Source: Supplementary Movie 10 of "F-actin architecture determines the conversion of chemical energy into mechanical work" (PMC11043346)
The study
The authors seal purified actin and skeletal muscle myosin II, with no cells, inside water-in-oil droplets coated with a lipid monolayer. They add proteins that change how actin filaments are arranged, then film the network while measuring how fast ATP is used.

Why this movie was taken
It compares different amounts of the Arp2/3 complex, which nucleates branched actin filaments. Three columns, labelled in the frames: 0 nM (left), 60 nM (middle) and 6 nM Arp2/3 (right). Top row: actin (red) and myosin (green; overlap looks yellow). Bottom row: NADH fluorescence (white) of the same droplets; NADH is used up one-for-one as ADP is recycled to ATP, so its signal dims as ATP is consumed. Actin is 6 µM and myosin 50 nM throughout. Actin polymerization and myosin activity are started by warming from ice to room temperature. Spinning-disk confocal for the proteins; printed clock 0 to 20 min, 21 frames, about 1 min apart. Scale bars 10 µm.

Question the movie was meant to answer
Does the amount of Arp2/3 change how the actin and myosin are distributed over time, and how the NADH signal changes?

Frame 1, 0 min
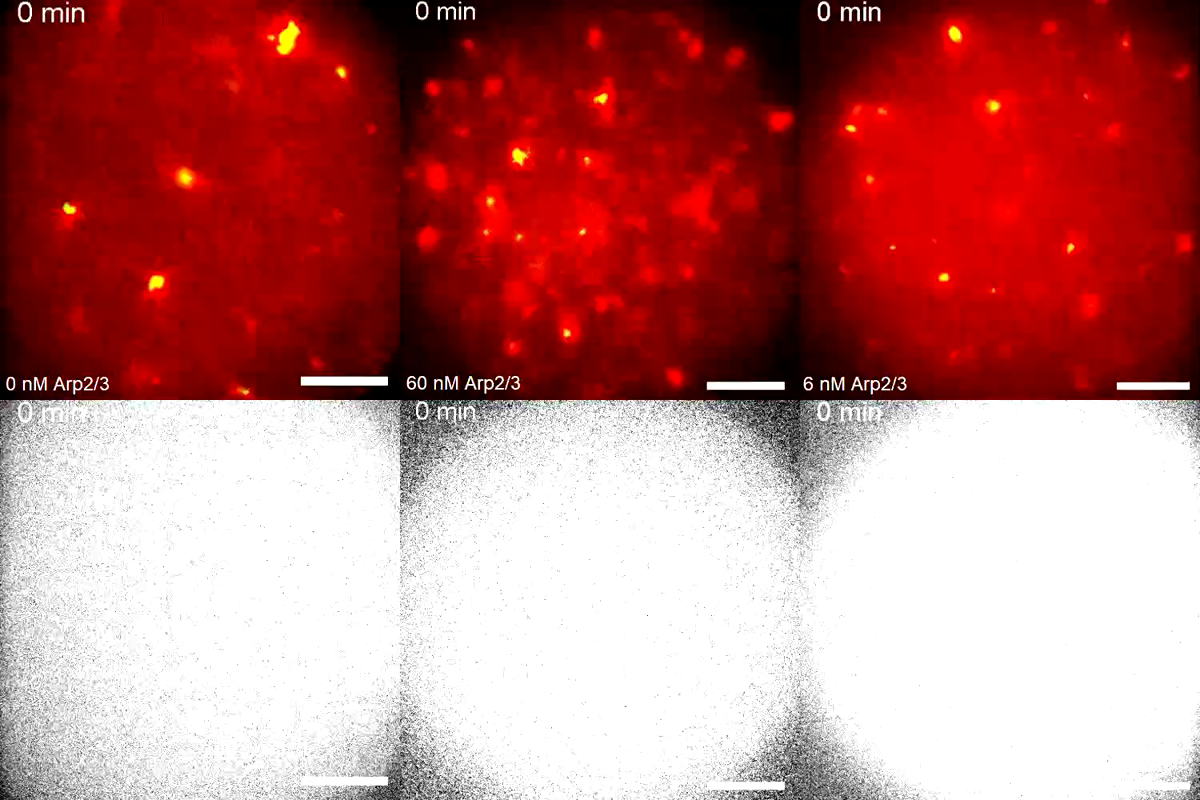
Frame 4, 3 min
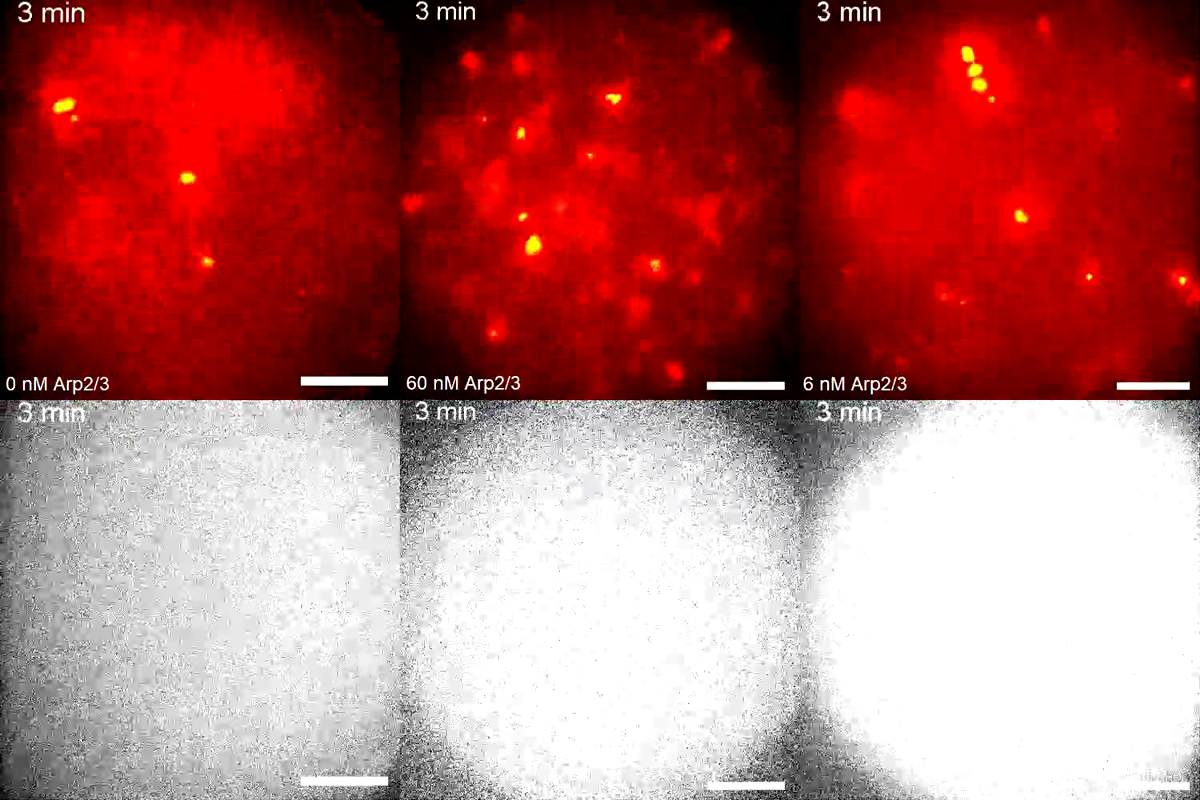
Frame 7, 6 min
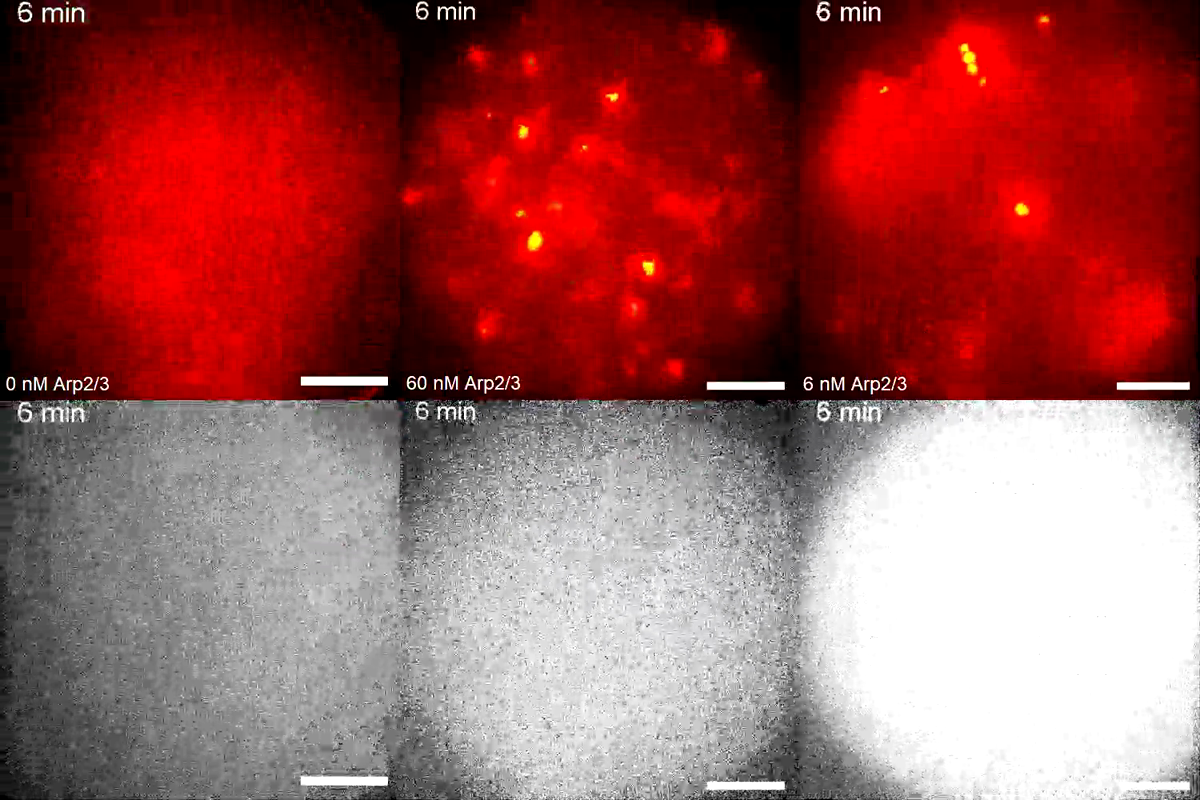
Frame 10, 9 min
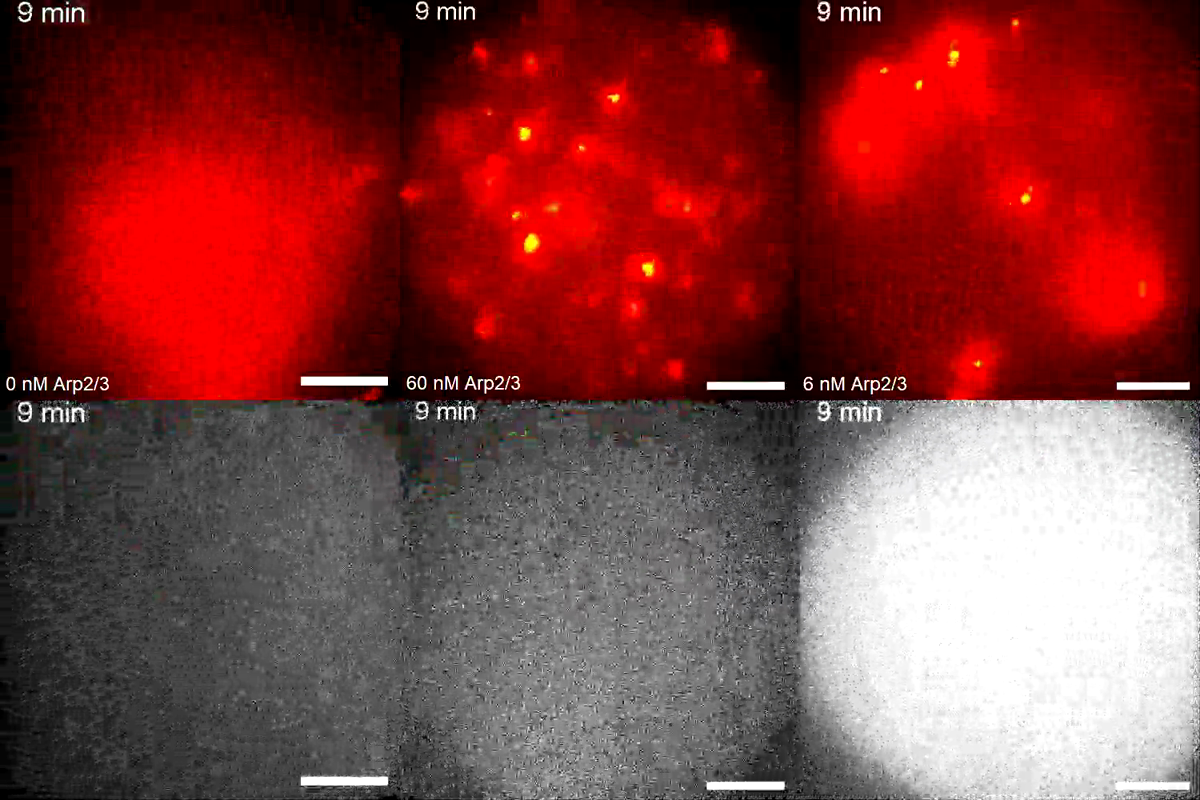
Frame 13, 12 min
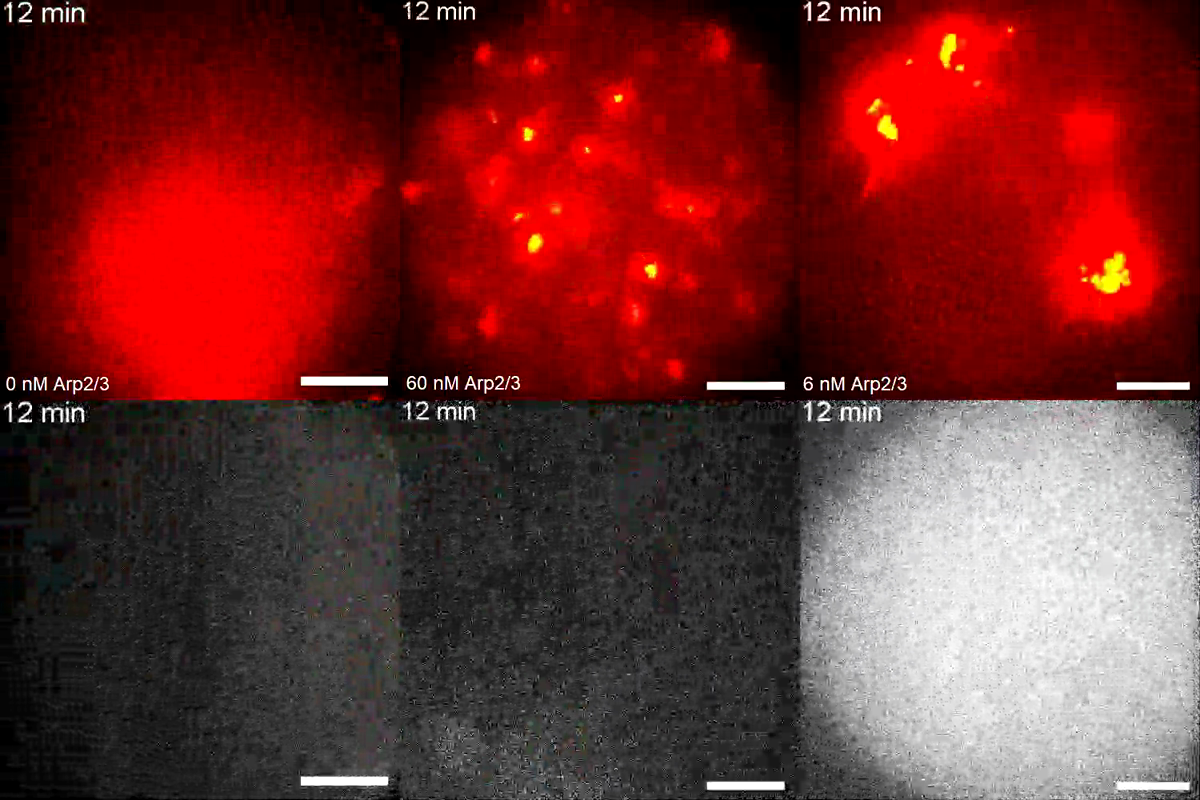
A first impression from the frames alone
A nearly motionless branched network keeps spending ATP. In the frames, the main myosin clusters and most actin foci at 60 nM stay within about a micrometre of their places from 3 min on, while NADH drops from near saturation to near the display floor by about 12 min. Established knowledge: NADH loss in a coupled assay reports ADP recycling, and myosin heads can cycle without net shortening. Inference: motors do mostly internal, futile work in a network that cannot relay force, so energy use is uncoupled from visible contraction. Turnover may even be kept high because the motors stay engaged with dense short filaments rather than jamming into one aggregate.

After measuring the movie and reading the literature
Branched actin stays still but burns ATP
In one droplet with 60 nM Arp2/3, the visible actin and motor clusters almost stop moving after about three minutes while fuel use goes on, matching the source paper's own statement and plots that branched networks spend ATP quickly without contracting.

The main claim that survives rests on one droplet. In the 60 nM Arp2/3 droplet, 7 of 10 myosin foci could be followed from 3 to 12 min, and all 7 moved less than 1 µm; their mutual distances stayed at 0.99 ± 0.06 of the starting values. Patch speeds are mostly 0.1-0.5 µm/min after 3 min, while the same measure finds about 1 µm/min or more in the contracting 0 and 6 nM droplets over much of that time. The network is not still from the start: it moves at 1-1.4 µm/min in the first two minutes.

The NADH loss is real, with one correction. The droplet centre is clipped white until about 3 min, so its apparent delay is a display effect. Edge pixels that are almost never clipped lose 8.6 units/min before 3 min, 14.0 from 3 to 6 min and 8.0 from 6 to 9 min. Loss does not slow when motion stops.

Tests that cannot be run come first among the limits: no 60 nM droplet without active myosin, no 3D recording, no NADH standard in the droplet. Myosin dependence is inferred from neighbouring conditions: about 4 µM/min for 300 nM Arp2/3 without myosin, 8.7 with blebbistatin and no Arp2/3, about 40 at 60 nM. Bleaching is unlikely, since the buffer control stays bright.

The best reading is continued myosin cycling on branched actin without contraction. Where the energy goes is untested. Unloaded cycling, bending and branch breakage are not separated, and no filament lengths are measured, so 'dense short filaments keep motors engaged' has no direct support. Against treating stillness as a sign of trapped active motors, Arp2/3 foci without myosin drift faster, and a blebbistatin droplet is also slow. Two of two 300 nM droplets with myosin also lose NADH fast without global contraction, but they are not nearly motionless.

The source paper already reports the finding, citing this movie, and plots it in Supplementary Fig. 10 with n=7-9 droplets at 60 nM. Fig. 4 labels Arp2/3 'dissipative', and Supplementary Fig. 8 gives its low efficiency. PMC9669029 and PMC11236970 show weak contraction in branched actin, without ATP measurements in the passages read.

What is left is small: in one droplet, ATP use persists through the moment of arrest. Interest is low.

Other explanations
1) Bleaching, focus or display causes the NADH drop. Against: buffer control stays saturated for 20 min, 6 nM still reads 118 at frame 21, and light was shuttered between exposures. For: display clipping does hide the first minutes at the centre; unclipped pixels still show the loss. About 3% as main cause.
2) ATP used by actin or Arp2/3, not myosin. Against: 1 of 1 no-myosin 300 nM Arp2/3 droplet falls only 255 to 227 by 20 min; paper mean about 4 µM/min, n=9. No 60 nM no-myosin droplet. About 3%.
3) Large contraction outside the plane. Against: red mean 140 to 152 and 9-13 green foci remain in plane, unlike 0 nM where foci vanish. One plane cannot exclude it. About 5%.
4) Visible clusters are jammed while dimmer or diffuse motors spend most of the ATP. Not excluded: green contrast would hide them. About 25%; compatible with the main explanation.
5) Enzyme lag after motors stop. Against: loss continues about 9 min after arrest and does not slow at arrest. About 3%.

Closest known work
PMC11043346 (source, opened): the same finding in the same droplet, with statistics; nothing of the main claim is left as new.
PMC9669029 (opened, passages): 7.4 and 74 nM Arp2/3 sheets with myosin show nominal strain, no retraction after ablation and confined thick filaments, with steric hindrance in simulation. Same stillness; differs as a 2D membrane-bound sheet, and the passages read report no ATP use.
PMC11236970 (opened, passages): branched cortex in liposomes attenuates contractility; no ATP consumption measurement in the passages read.

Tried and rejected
Red-focus tracking: 81-99 peaks per frame, identities unreliable; among the 52 linked to frame 13 the median shift was 8 px (about 1.0 µm) and the largest 23 px (3.0 µm), more than the green foci, though links may switch. Droplet-centre NADH for early rates: clipped. My first rim mask allowed 25% clipping and is replaced by the strict mask. Absolute slopes across panels (31, 25, 15 units/min at 60, 0, 6 nM): display ranges unknown, so not used as rates. The 0 nM panel is not independent of S9: traces and images match. Whole-panel drift correction was not applied; global shifts after frame 5 were 0.6 px or less per frame.

